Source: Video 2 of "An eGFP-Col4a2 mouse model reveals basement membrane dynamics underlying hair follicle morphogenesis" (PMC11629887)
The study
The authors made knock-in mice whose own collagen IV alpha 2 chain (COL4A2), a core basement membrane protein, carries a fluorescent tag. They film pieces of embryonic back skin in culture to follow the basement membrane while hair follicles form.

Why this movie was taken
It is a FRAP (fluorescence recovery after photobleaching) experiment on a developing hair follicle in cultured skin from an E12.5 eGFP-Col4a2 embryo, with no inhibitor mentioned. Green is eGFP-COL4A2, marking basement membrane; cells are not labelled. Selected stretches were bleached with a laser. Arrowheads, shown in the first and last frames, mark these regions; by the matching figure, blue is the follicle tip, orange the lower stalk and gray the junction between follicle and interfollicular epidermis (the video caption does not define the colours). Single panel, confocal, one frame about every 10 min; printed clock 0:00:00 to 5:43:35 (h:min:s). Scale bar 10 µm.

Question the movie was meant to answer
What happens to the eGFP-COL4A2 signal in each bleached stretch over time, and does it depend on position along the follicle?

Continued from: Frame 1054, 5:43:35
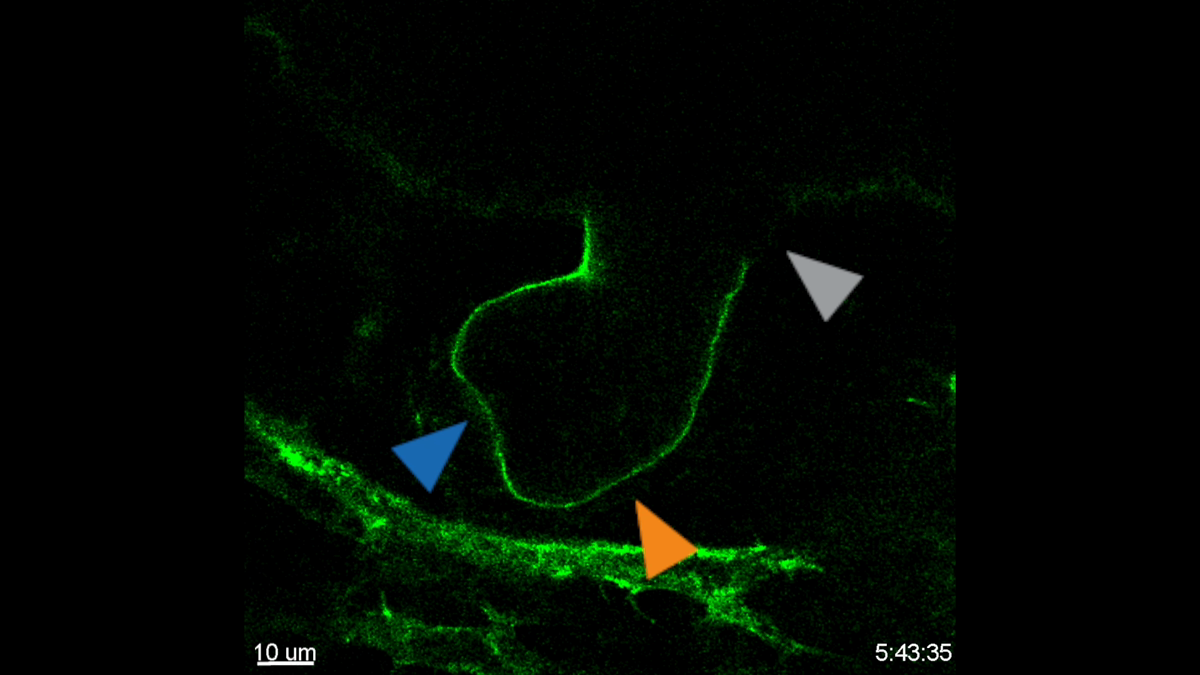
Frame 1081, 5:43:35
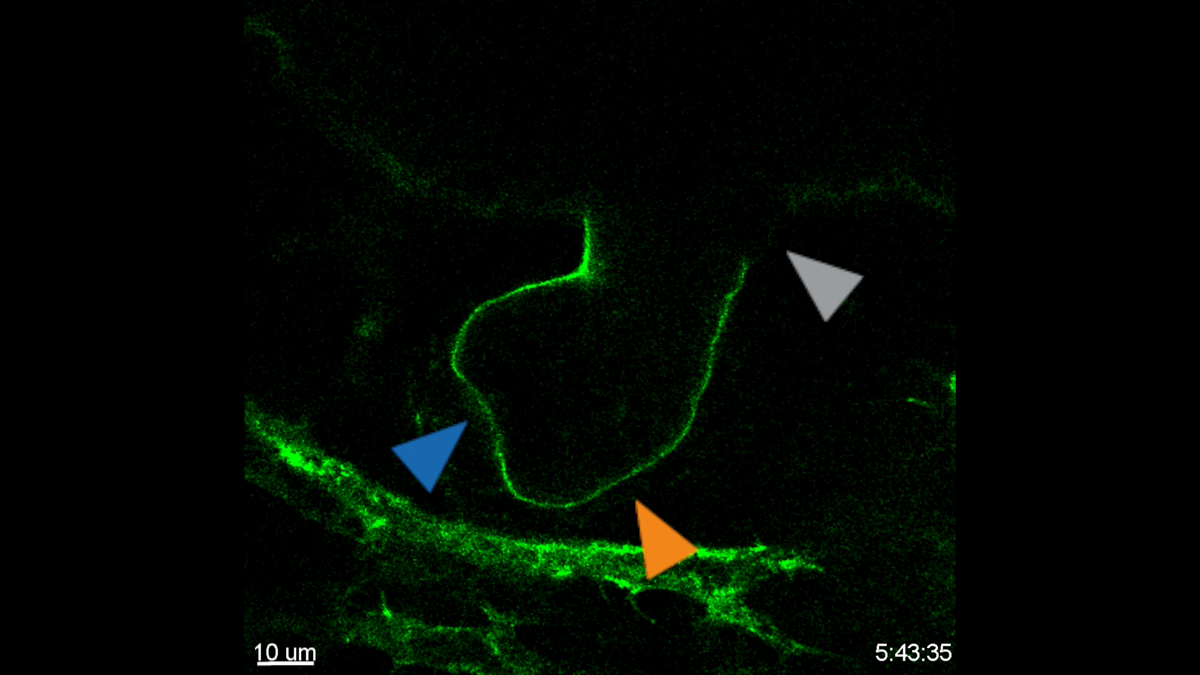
The follicle and its basement membrane have had no further time to act: the printed clock still reads 5:43:35 and the eGFP-COL4A2 pattern is the same, so this is the last time point being held. The continuous tip and lower-stalk lines and the very faint, broken line at the junction therefore stand as the endpoint already described, with no new evidence about how fast collagen IV is incorporated at each site. The tip line is still broad beside its sharper flanks, and with no later time point the movie cannot confirm that this is tilt, as seems probable; its total signal gives no sign of a late loss of COL4A2. The softened corner between flank and lower stalk and the dermal vessel-like structure are also unchanged, so the flexing has neither continued nor reversed here.

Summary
A basement membrane supports the follicle bud and continues into the epidermis. Bleaching removed fluorescence from eGFP-COL4A2 at three stretches, probably leaving the matrix intact. All three stayed dark at 0:10, with distinct edges, so the existing collagen IV was not sliding freely. By 1:00 a faint line crossed much of the tip stretch, and a thin bridge completed it by 2:01. The lower stalk followed, with a dim, nearly continuous line at 2:01 and a continuous one by 3:32. Both kept gaining: by 4:53–5:33 the tip carried about half as much signal again as at 2:41–3:32, and the lower stalk about 40% more, while unbleached membranes did not brighten. The junction gained only a very faint, broken line, detectable from about 2:41.

Because signal rose mainly along the stretches rather than advancing from their ends, cells are probably secreting new trimers that assemble into the sheet. The epithelial or dermal source cannot be seen. Meanwhile the renewed and older membrane bent together, as corners sharpened and softened, probably under changing cell forces. The bud did not clearly grow deeper relative to the epidermis.

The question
Yes, recovery depends on position: the tip refilled first, the lower stalk later, and the junction hardly at all. The 0:00 frame shows all three stretches dark. The 2:01 frame shows the tip bridged by a thin line, the lower stalk dim and the junction dark. In the last 50 minutes the tip reaches roughly 80–90% of its unbleached neighbours and the lower stalk 60–70%. The junction line stays near one-eighth to one-seventh of the epidermal membrane beside it, across a gap still about 12 µm long.

For this follicle the ranking is clear, but the explanation is only partly answered. Incorporation fits best, yet incorporation and removal are not separated. Some late gain at the tip comes with a broader line, so tilt may add to it. One follicle, shifting focus and a very weak junction signal prevent reliable rates. In embryonic skin with tagged COL4A1, ten-minute FRAP found under 15% mobile in the interfollicular membrane (PMC10557719), consistent with recovery here needing hours.

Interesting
1. Collagen IV is incorporated while the bud's depth and width end close to where they began. Incorporation may therefore serve replacement or densification as well as expansion. Confidence is moderate, since one section misses growth in depth. Three-dimensional imaging with pulse-chase labelled COL4A2 could separate addition, loss and area growth.

2. The bud is asymmetric. One side bulges beneath a neck whose corner becomes sharper by 4:53, while the opposite flank stays fairly straight. Planar-polarised cell movements tilt mouse placodes toward the anterior (PMC10499026), which could explain this, but the axis is not marked here and oblique sectioning could contribute. Imaging cell membranes and myosin in oriented skin, with local laser cuts, would test this.

3. A faint, patchy arc of COL4A2 encloses a small pocket of mesenchyme against the indented, fast-recovering tip, as at 0:10, 2:01 and 4:42. It resembles the collagen IV basket described around the dermal condensate (PMC10557719), so the tip stretch probably faces the future dermal papilla; a nearby capillary is less likely. Confidence is moderate, without a cell marker. Whether condensate cells supply collagen IV to the tip is open. A dermal-condensate marker, then tissue-specific *Col4a2* deletion combined with FRAP, would test it.

